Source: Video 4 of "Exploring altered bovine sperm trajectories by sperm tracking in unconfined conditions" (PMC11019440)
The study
The authors film frozen-thawed sperm from one bull in glass capillaries 200 µm deep, track the heads with their own MATLAB routine, and compare untreated sperm with sperm given 0.1 nM cypermethrin (CYP), a pesticide that inhibits the phosphatase PP2B, at 10, 30 and 60 min.

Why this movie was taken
It is one of six example movies of the two conditions over time, and shows the CYP condition. The caption says 30 min, but Movie 5 has the same caption, and the file order suggests 10 min; the time point is unsure. Single brightfield panel, 20X objective, no fluorescence. Coloured lines are computed head tracks, classed by curvilinear velocity: blue slow (25-80 µm/s), green medium (80-150 µm/s), magenta rapid (above 150 µm/s). The full recordings lasted 10 s at 100 frames per second; this is a 1 s cut (100 frames, so about 10 ms apart). The same tracks are already drawn in the first and last frames. No printed clock or scale bar.

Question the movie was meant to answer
How do sperm in the CYP condition swim, at what speeds and along what kinds of path?

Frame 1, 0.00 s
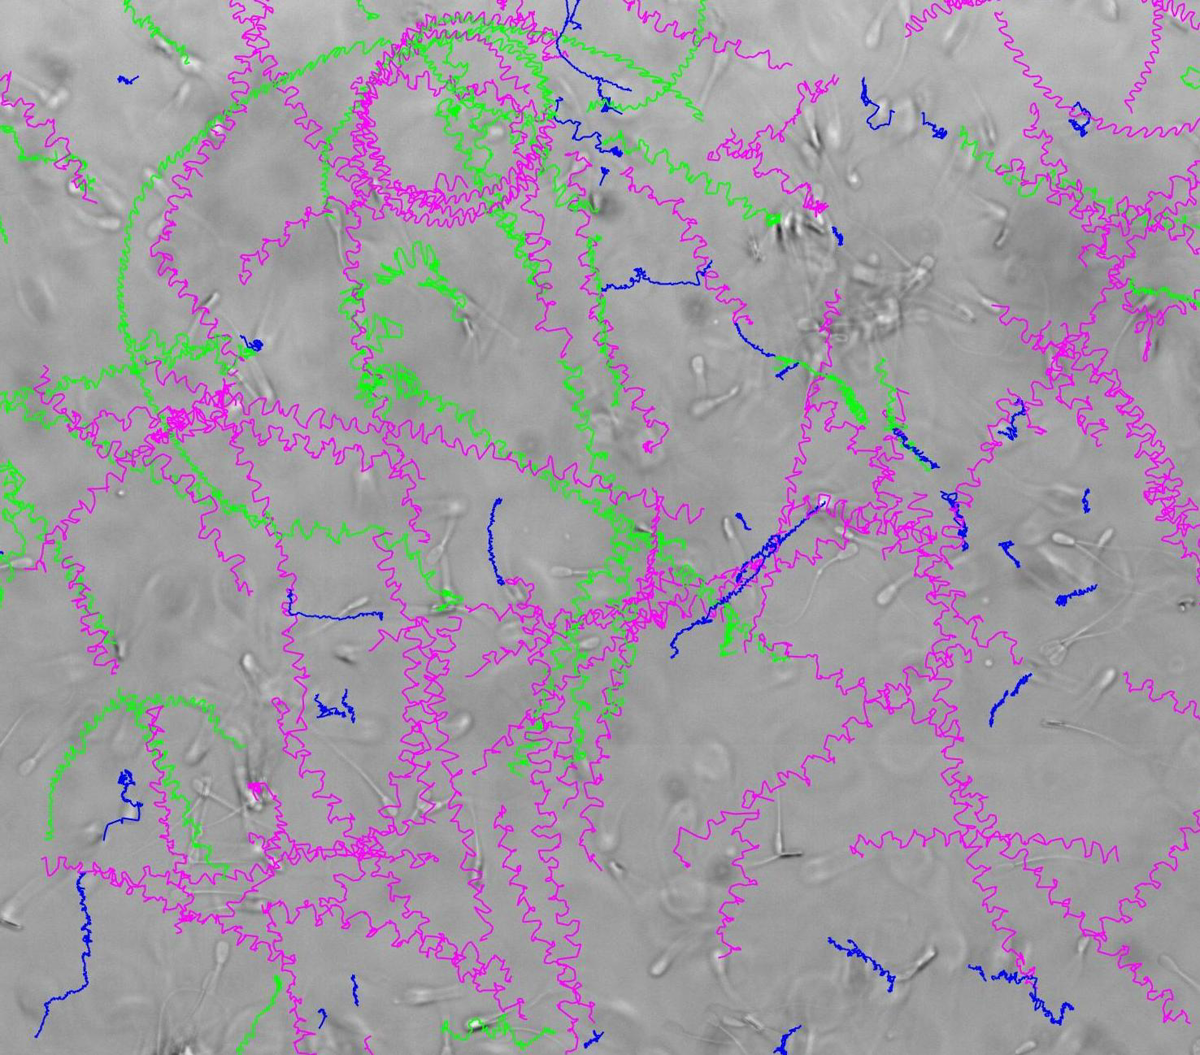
Each bull sperm couples a flat, paddle-shaped head to a midpiece packed with mitochondria and a long flagellum. Dynein motors bend the flagellum using ATP, and calcium, cAMP and phosphorylation tune the beat. PP2B (calcineurin) is a calcium-dependent phosphatase in this control system; in mice, losing its sperm form leaves the midpiece stiff and impairs hyperactivated swimming. The experiment asks whether cypermethrin, a PP2B inhibitor, alters speed or path when cells can swim in depth as well as along a wall.

The population is mixed. Many tracks fall in the rapid class and zigzag along fairly straight or gently bent paths, as expected when each beat swings the head sideways while the cell advances. Other cells circle: one rapid track loops repeatedly over nearly the same ring, and medium-speed cells trace broad arcs, probably from an asymmetric beat or a nearby wall. Slow cells leave short tracks, suggesting weak beating, tethering or drift. Several untracked sperm lie with tails extended, and some gather in clumps, both common after freeze-thaw. Blurred heads show that cells occupy several depths.

The tracks are already complete, so they summarise swimming rather than show it at this instant, and without the control they cannot reveal a cypermethrin effect.

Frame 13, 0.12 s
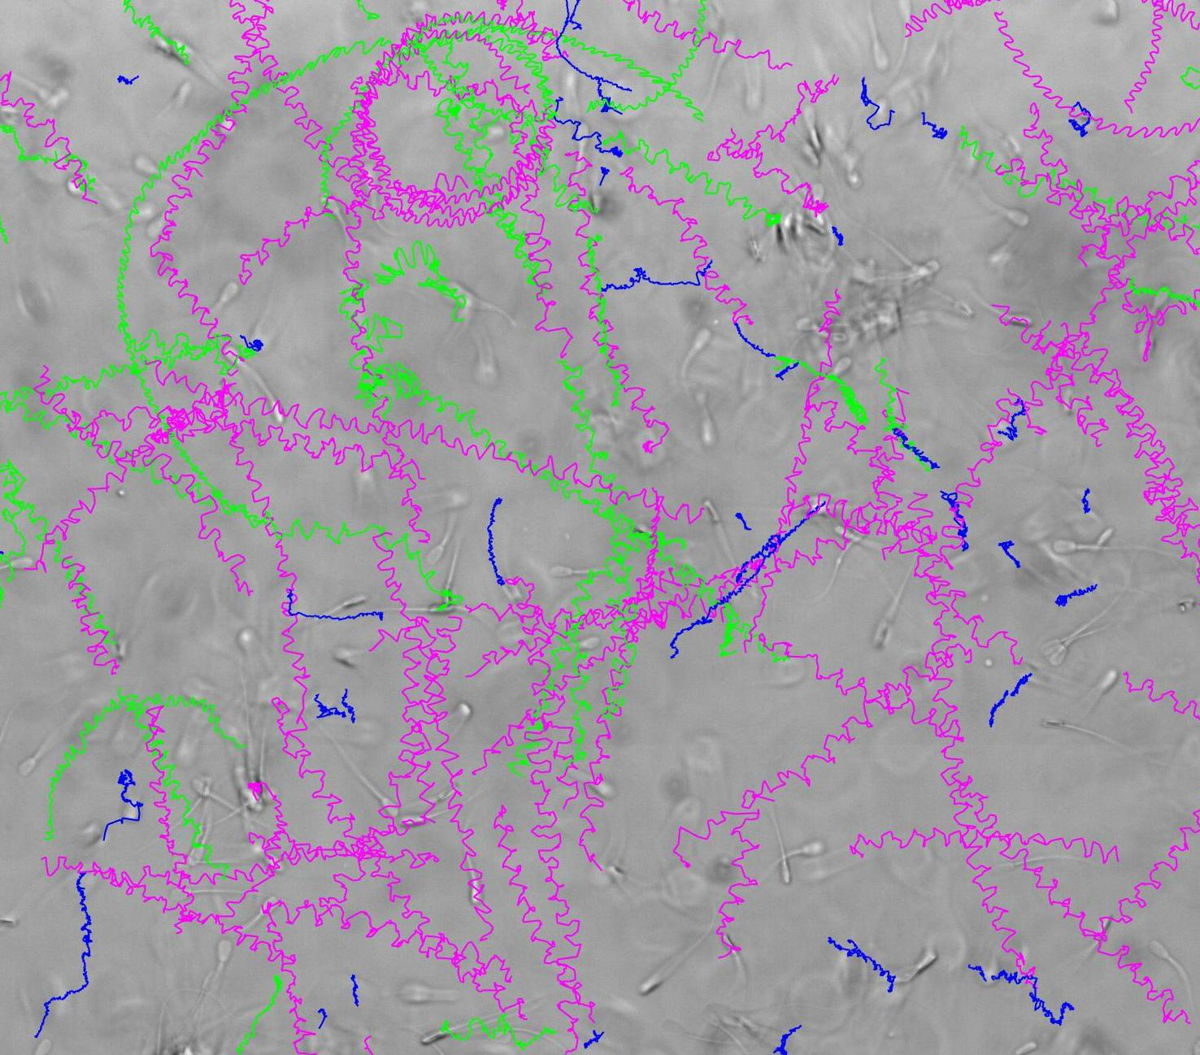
Motile sperm are now swimming and turning about their long axis. In the open area below the large clump, one cell advances about one and a half head lengths in 0.12 s, tail trailing. Its head goes from a broad paddle to a narrow, dark profile near 0.05 s, broadens again, and ends narrow about 70 ms later. Since the bull sperm head is flat, this fits rolling or rocking; a tilt or focus change could add to it. Dynein-driven bending that is partly out of plane would supply the torque.

In other bovine sperm, rolling cells progress even when the beat is uneven, while cells that do not roll swim in circles (PMC8387022). That could explain the mix of straight and looping tracks here, although I cannot link this cell to a track class.

A sperm to the left of the clump swims about one head length in the opposite direction, so bulk flow is not carrying the swimmers. Held sperm are not all inert: among the cells with splayed tails, a V-shaped pair keeps both heads still while one flagellum bends out and back, roughly every 60 ms. With only a beat or two covered and no control, none of this can be assigned to PP2B inhibition.

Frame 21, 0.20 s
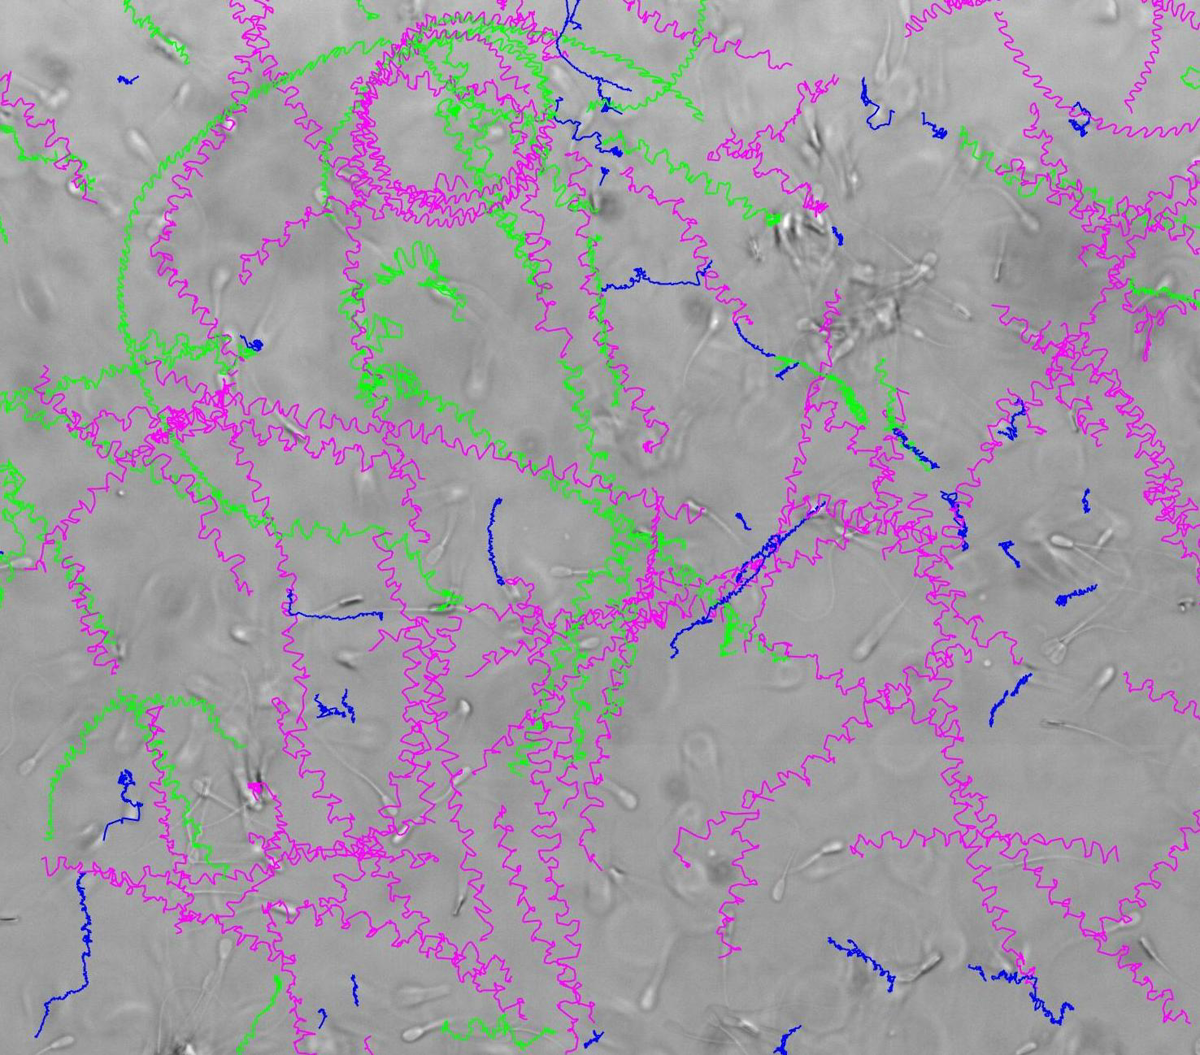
Several sperm are rotating their flat heads independently as their flagella beat. The cell below the large clump again shows its broad face after narrowing, while a sperm to the left of the clump turns narrow near 0.16-0.17 s and widens by 0.20 s. Because these changes are out of step, a shared focus shift is unlikely and rolling or rocking, driven by each cell's own beat, gains support; the direction and completeness of the turns remain unresolved.

The cell below the clump advances about one head length in these 0.08 s, close to its earlier pace, while its head also swings from side to side. Curvilinear velocity counts that swing, so a rapid-class track need not mean equally rapid net progress.

The large clump stays in place, but heads and tails shift within it. Part of this is a sperm moving along its underside, its head advancing toward the clump's far end while turning; other, held cells are probably beating too. In the group with splayed tails, heads keep their place while one alternates between broad and narrow. Nothing here isolates a PP2B effect.

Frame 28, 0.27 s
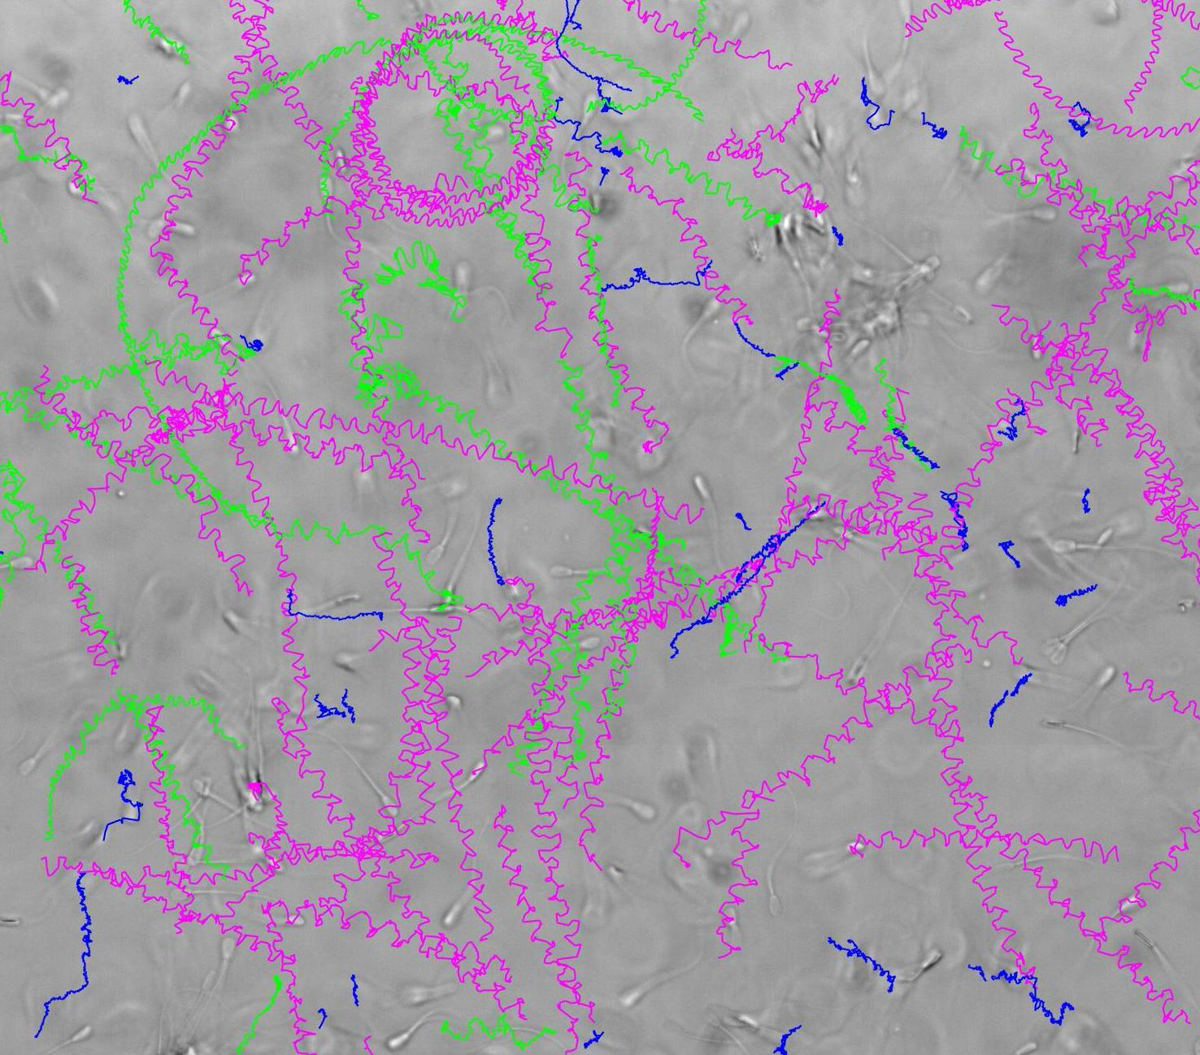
The sperm are repeating their head movements, so rolling or rocking looks like a rhythm driven by the flagellar beat. Below the large clump, one cell's head is edge-on at 0.21 s, reopens by about 0.24 s and is edge-on again near 0.26-0.27 s. With its earlier edge-on views near 0.05 and 0.12-0.13 s, the average cycle is about 70 ms, this one being shorter. If each view marked a half-turn, the cell would roll about seven times per second, but rocking would look the same. In other work on mouse sperm, each beat gives a brightness pulse from the head whether the roll is completed or aborted, so the pulse alone is not a reliable sign of rolling (PMC4354980).

The sperm left of the clump narrows and darkens near 0.24 s and is broad again at 0.27 s, while its tail swings and returns. Its head gains rather more than half a head length and has moved steadily away from its starting point, so it is swimming freely while its head sways.

Sperm with splayed tails stay in place, yet the V-shaped pair's bending flagellum shows that a held cell can keep beating. A few cycles without the control cannot show whether PP2B inhibition changes this rhythm.

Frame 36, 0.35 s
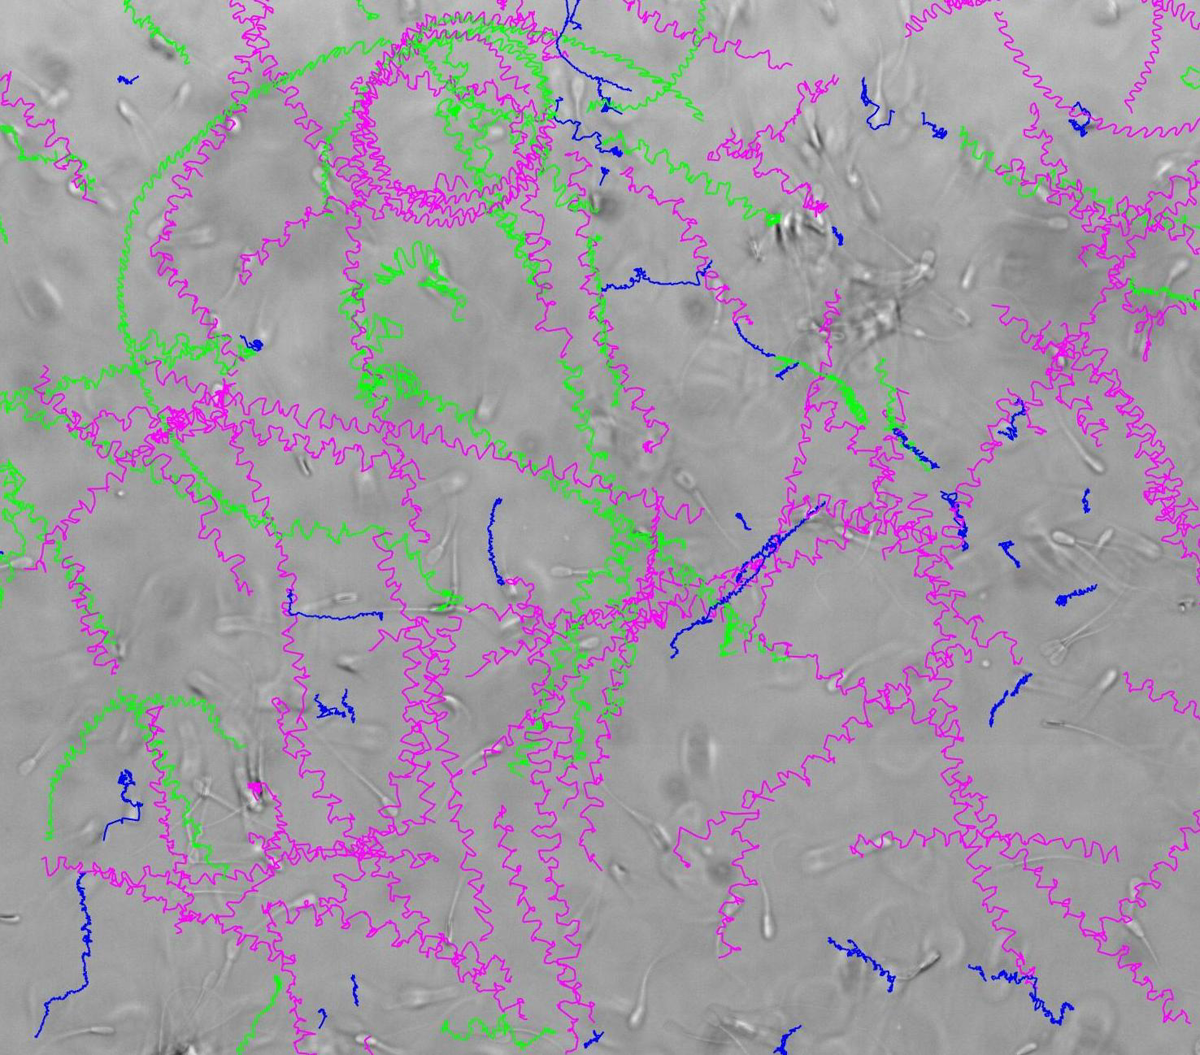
Several sperm now turn flagellar beating into clear forward progress. In the lower part of the open area, one cell advances about a head length in 0.08 s with its tail trailing. Its head is pale and indistinct at first, narrow and dark at 0.31-0.34 s, then bright at 0.35 s, as expected for a flat head rolling or rocking, though movement in depth probably adds to the change.

Nearby, a head beside a stationary, out-of-focus sperm moves off along the start of a rapid-class track, so it is probably the cell that made it. The swimmer below the large clump bows its flagellum and gains a little under one head length.

Another swimmer, farther toward the lower edge, is edge-on near 0.26-0.27 s and again near 0.31-0.32 s, broad in between. Its cycle of roughly 50 ms is shorter than the average of about 70 ms in the cell below the clump, so each flagellum may keep its own pace, though one cycle at this sampling is little evidence. Cypermethrin's contribution remains unresolved.

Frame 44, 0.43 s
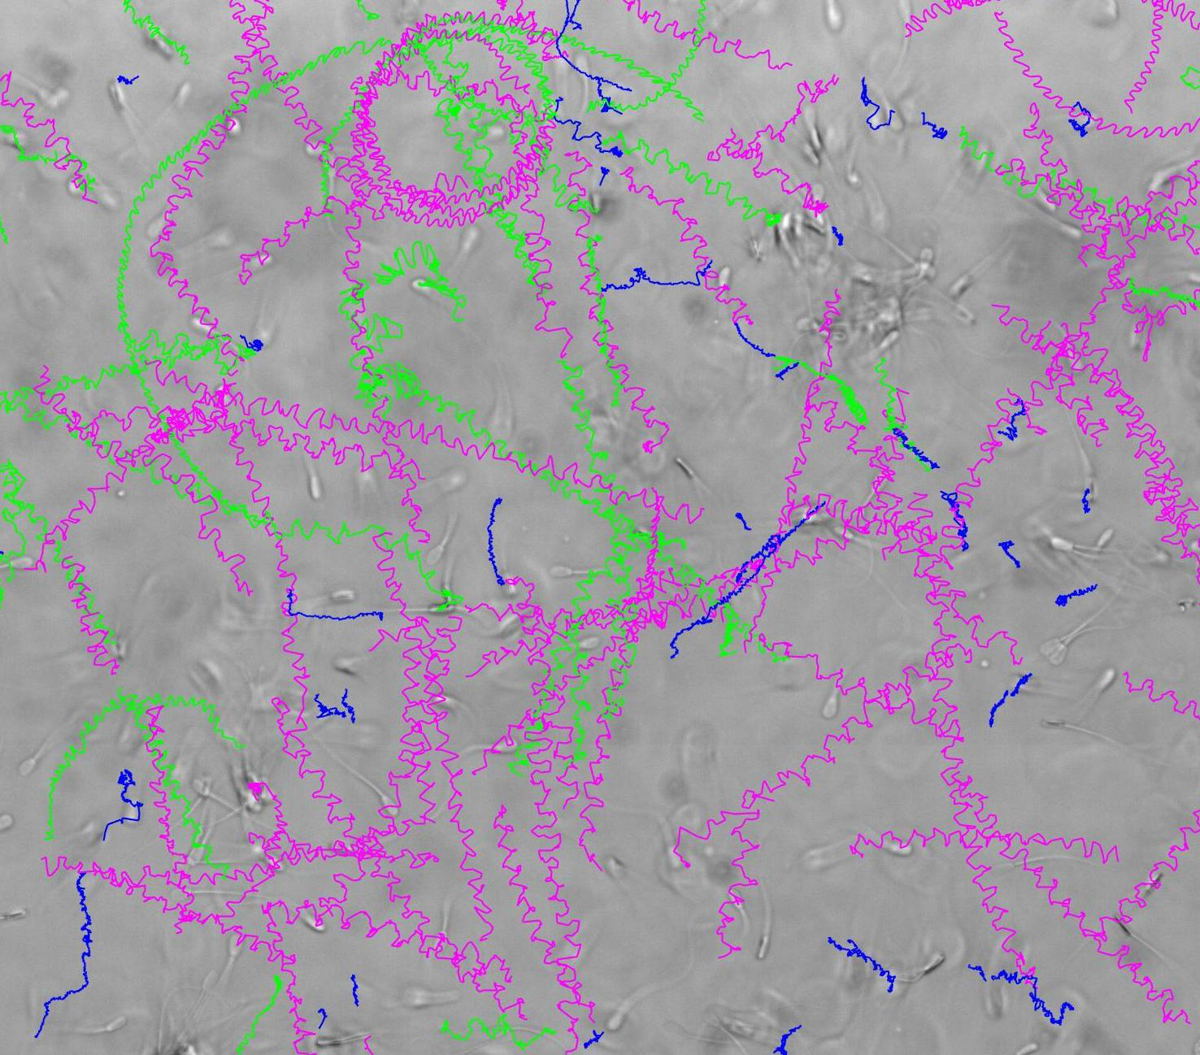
Flagellar beating is again producing different amounts of travel in neighbouring sperm. On the outer side of the large clump, a sperm swims in head-first, having come about one head length since 0.14 s, and now swings its head while gaining only about half a head length. Its head is narrow and dark at 0.38 s, broad and pale by 0.40-0.42 s, then narrow again at 0.43 s. This repeat of about 50 ms fits a cyclic flagellar drive, with both rolling and rocking still possible. It lies clear of the clump, and no attachment is seen.

Along the clump's underside, the sperm seen earlier keeps advancing, its head turning from edge-on at 0.38 s to broad by 0.40-0.42 s.

Farther out, another sperm moves head-first by about one head length toward the splayed, held cells, its tail trailing. A third, near the dark out-of-focus patch, advances while its body axis tilts. Asymmetric beating, rolling or motion in depth could cause that turn; so short a sequence cannot separate them or reveal a cypermethrin effect.

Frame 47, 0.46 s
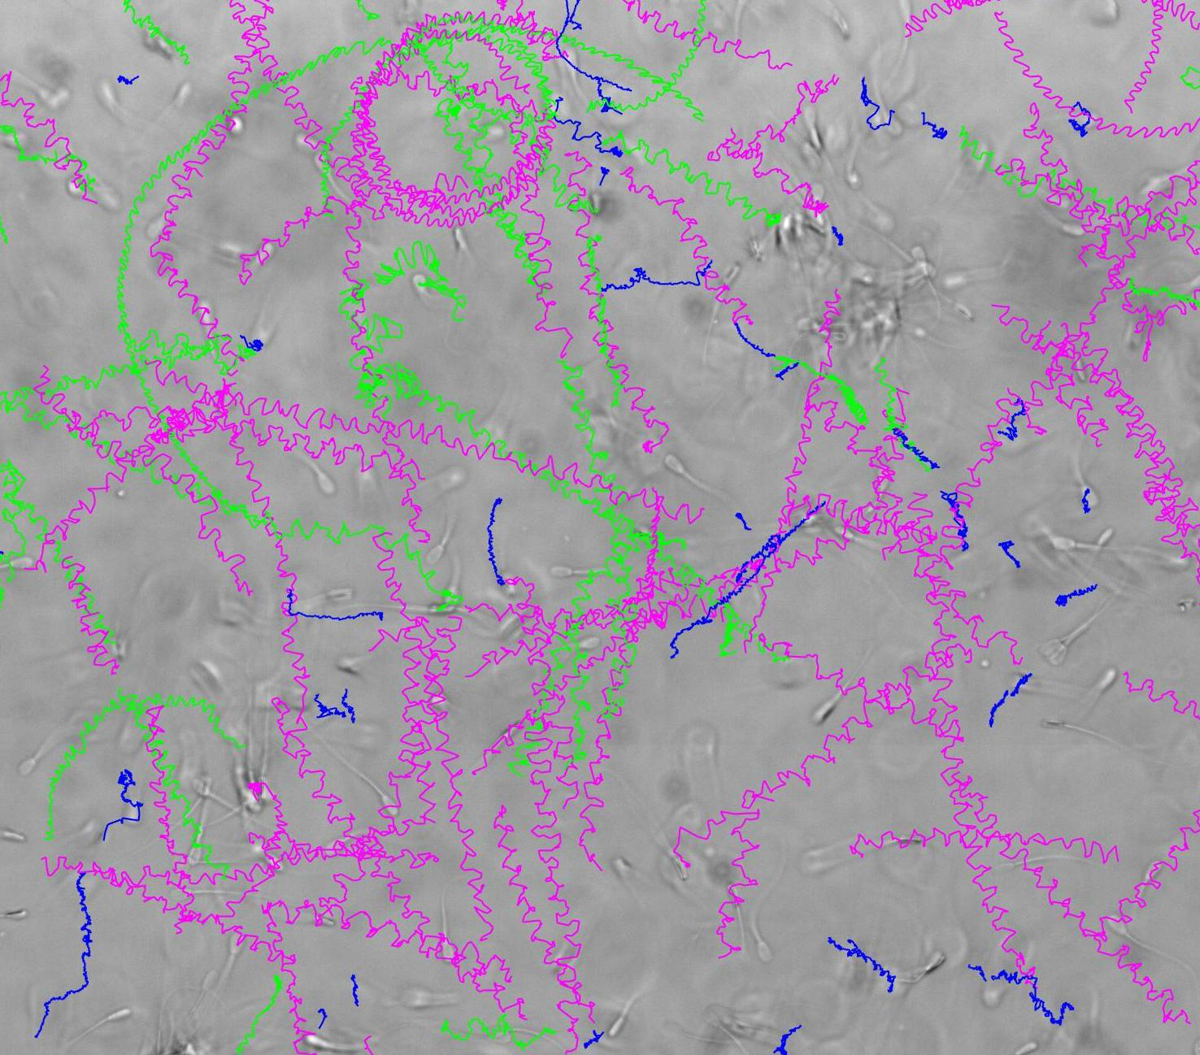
Sperm heads are completing another part of their turning cycle, each on its own timing. The cell on the outer side of the large clump, narrow and dark at 0.43 s, is still narrow at 0.44 s, then broad and pale at 0.45-0.46 s as its axis swings level. Its broad view at about 0.40 s returns after roughly 50-60 ms, which strengthens the case for a repeating flagellar drive, although rolling and rocking still look alike. Its head leads toward the clump with the tail behind, the posture of a cell swimming in rather than one hanging from the clump.

The swimmer in the open area below the clump does the reverse, broad at 0.43 s and edge-on and dark by 0.46 s, while the sperm left of the clump also narrows and tilts. These opposite changes again fit independent beats better than a shared focus shift. The heads of the splayed group stay put, and nothing here separates a cypermethrin effect from ordinary variation between cells.

